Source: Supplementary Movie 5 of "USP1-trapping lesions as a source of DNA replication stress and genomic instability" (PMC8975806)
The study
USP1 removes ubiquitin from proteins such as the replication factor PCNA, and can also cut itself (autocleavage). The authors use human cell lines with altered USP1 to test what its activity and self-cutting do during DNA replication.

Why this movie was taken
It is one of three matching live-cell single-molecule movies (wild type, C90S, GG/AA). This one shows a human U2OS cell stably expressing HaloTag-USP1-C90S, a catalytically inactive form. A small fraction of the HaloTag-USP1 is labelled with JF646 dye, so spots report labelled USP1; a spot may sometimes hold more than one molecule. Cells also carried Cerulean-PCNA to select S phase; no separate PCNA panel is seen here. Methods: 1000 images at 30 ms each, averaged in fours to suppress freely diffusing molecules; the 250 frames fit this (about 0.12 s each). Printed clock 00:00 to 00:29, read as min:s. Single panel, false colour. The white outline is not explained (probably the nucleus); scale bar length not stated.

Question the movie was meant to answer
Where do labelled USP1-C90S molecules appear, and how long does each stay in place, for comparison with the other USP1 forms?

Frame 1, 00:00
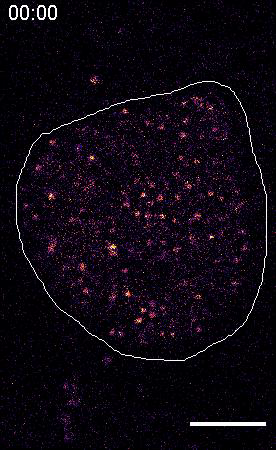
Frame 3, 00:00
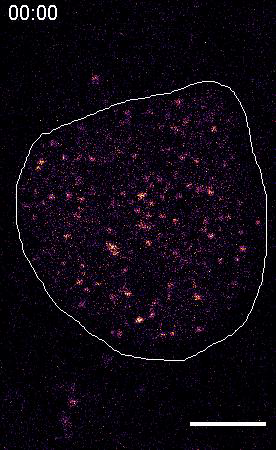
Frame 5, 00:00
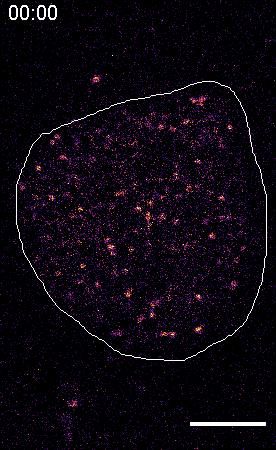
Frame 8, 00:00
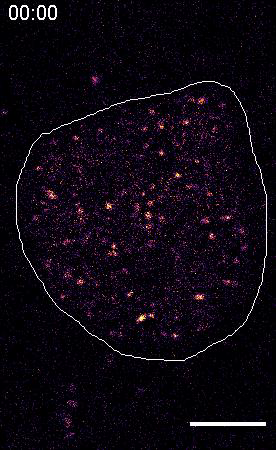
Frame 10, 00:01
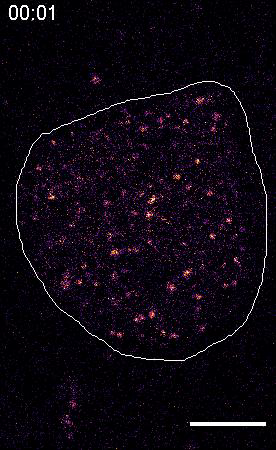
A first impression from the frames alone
Inactive USP1 stays at some sites for many seconds, beside very brief visits. Seen: some sites appear for one or a few averaged frames. The central main site is followed without a dark gap to about 00:18, the lower-interior site to about 00:23, and one right-of-centre site for about the last 20 s. Several end in one or two frames. Known: freely diffusing nuclear protein should blur within 0.12 s, and catalytically dead deubiquitinases can still hold ubiquitin. Inference: without catalysis USP1 may become trapped on a ubiquitinated chromatin substrate because it cannot finish the reaction, with the brief visits being search contacts. Such trapping could itself obstruct replication. Wild type is needed to show any prolongation.

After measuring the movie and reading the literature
Inactive USP1 lingers about like normal USP1
In one filmed nucleus, labelled molecules of a dead form of the enzyme USP1 make mostly very brief stops and a few stops of 10-25 seconds, but the normal enzyme in its matching film does too, so the long stops do not show that the dead enzyme is trapped.

USP1 must dock on chromatin, remove ubiquitin from clients such as PCNA and leave. The reader proposed that the dead C90S form cannot finish the job and stays stuck at some sites.

The tests that would settle the cause (several dark intervals, histone bleaching control, PCNA K164R, UAF1 loss, ubiquitin-binding-dead C90S) cannot be run on these films. What can be tested is whether long stays differ from wild type.

The pattern is real in this one nucleus. All four named sites persist: the central one about 18 s, the lower-interior one to 23.6 s, and two others for about 17 s or more. Most tracks last one averaged frame; 19 of 9,888 exceed 10 s. Shuffling frame order cuts gap-free tracks over 2 s from 127 to 4, and drift is negligible. "No dark gap" holds once one- or two-frame dropouts are bridged.

The catalysis-specific explanation fails its available control. Wild-type USP1 has equally long sites with abrupt ends. Of events longer than 1 s that begin on film, 16 of 183 exceed 10 s in C90S, 11 of 104 in wild type and 48 of 429 in GG/AA. C90S and wild type remain alike after noise matching (z=0.56-0.88). This comparison would detect a doubling (98%) but not a 1.2-fold change (21%), and it is one cell each. Gap-free tracks point the other way (over 5 s: 42 of 127 against 15 of 70), but are sensitive to the unequal noise.

The paper's population data agree: over 33 and 16 nuclei, C90S dwell is near wild type, bulk decay is alike, and C90S is not enriched at new DNA. The authors state that trapping was not observed for C90S and argue that Spartan removes it; depleting Spartan lengthens C90S dwell, but wild-type dwell too. More C90S is on chromatin (about 3.4-fold; about 6-fold), alongside about 2.8-fold more soluble protein. More molecules bound is different from each staying longer.

What ends a long stay is unresolved. The authors assign the 3.8 s component to bleaching. Whole-movie events over 15 s exceed 3.8 s simulations (22 against 1-7), but late-starting ones do not (4 against 0-4). A stable, activity-independent population is possible but unproven.

Verdict: observation confirmed; catalysis-dependent trapping not supported by this movie. Brief and persistent binding, the trapping idea and its limits for C90S are in the source paper (PMC8975806), so this is an ordinary finding.

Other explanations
1. C90S is held on ubiquitinated substrate because it cannot finish the reaction, visibly prolonging stays in this assay. About 10%. For: chromatin enrichment, gap-free >5 s tracks, fork slowing, and Spartan knockdown lengthening C90S dwell. Against: no difference from wild type in site events; dwell near wild type over 33 versus 16 nuclei; C90S not enriched around EdU (Fig. 3h p=0.13; Supp. Fig. 5b p=0.09 with the median lower than wild type); authors say trapping 'was not observed' for C90S. Spartan knockdown also lengthens wild-type dwell. Trapping masked by Spartan removal (Fig. 6) is the authors' own model and is not tested by this movie.

2. The slow component is only dye bleaching of bound molecules, as the authors state (3.8 s). About 40%, compatible with the best explanation. For: gap-2 track tails >2 s are 3.24, 2.90 and 2.19 s in C90S, wild type and GG/AA; events starting after frame 60 fit a 3.8 s simulation. Against: 22 events >15 s in the whole C90S movie versus 1-7 over six 3.8 s simulations matched roughly in density; track tails >4 s in C90S 4.56 s and site-event tails >8 s about 8.3 s; bulk signal lasts about 17-20 s.

3. Long sites are several or successive molecules at one place. Likely for some (perhaps half). For: stepped traces at (268,84) and (261,160); events >=0.6 s recur within 2.5 px above shifted controls (132 versus 37 at 8-16 s), equally in wild type (124 versus 36). Broken tracks and blinking inflate this.

4. Drift, repeated frames or chance linking alone: rejected.

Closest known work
Nearest: PMC8975806 (source, opened): same movie and question; reports short and long stays, proposes USP1 trapping, and finds C90S dwell near wild type unless Spartan is depleted. It already holds the reader's idea and its main counter-evidence. Left as new: only the within-movie check that long stays are alike in C90S and wild type (one cell each), and doubt over the 3.8 s bleaching assignment, which is not established.

PMC6172466 (opened, passages): cysteine-to-alanine mutation greatly raises ubiquitin affinity of some deubiquitinases; a C146S Ubp8 module bound K48 diubiquitin at 4.6 uM. Same idea of dead deubiquitinases holding ubiquitin; differs in being mainly C-to-A and not USP1.

PMC5482060 (opened, passages): glucocorticoid receptor tracking with short and long residence components, shaped by frame interval and bleaching. Same kind of kinetics and caveat; different protein.

PMC4326527 (opened, passages): USP1 C90S does not reduce Ub-PCNA or self-cleave; no residence times in the passages read.

PMC11403619 and PMC10954467 (search listing only, not opened).

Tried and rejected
- Excess of very long events as proof that 3.8 s is not the bleaching time: the first simulation was too sparse early; the density-matched one leaves an early excess only, so not claimed. Its clustered version gave up to 7 events >15 s.
- Frame shuffle as a null: good for gap-free tracks, weak with gaps or for site events.
- Repeat visits to the same sites: above shifted controls but equal in wild type, confounded by track breaks and blinking.
- More gap-free >5 s tracks in C90S than wild type: not accepted as prolongation, since noise-matched site events show no difference; tracks were not themselves noise-matched.
- GG/AA versus wild type was also null (z=0.85; -0.47 with all starts), so one movie per form misses the roughly 1.2-fold difference the paper reports; power at 1.2-fold is only 21%. The power figure treats events as independent and is optimistic.

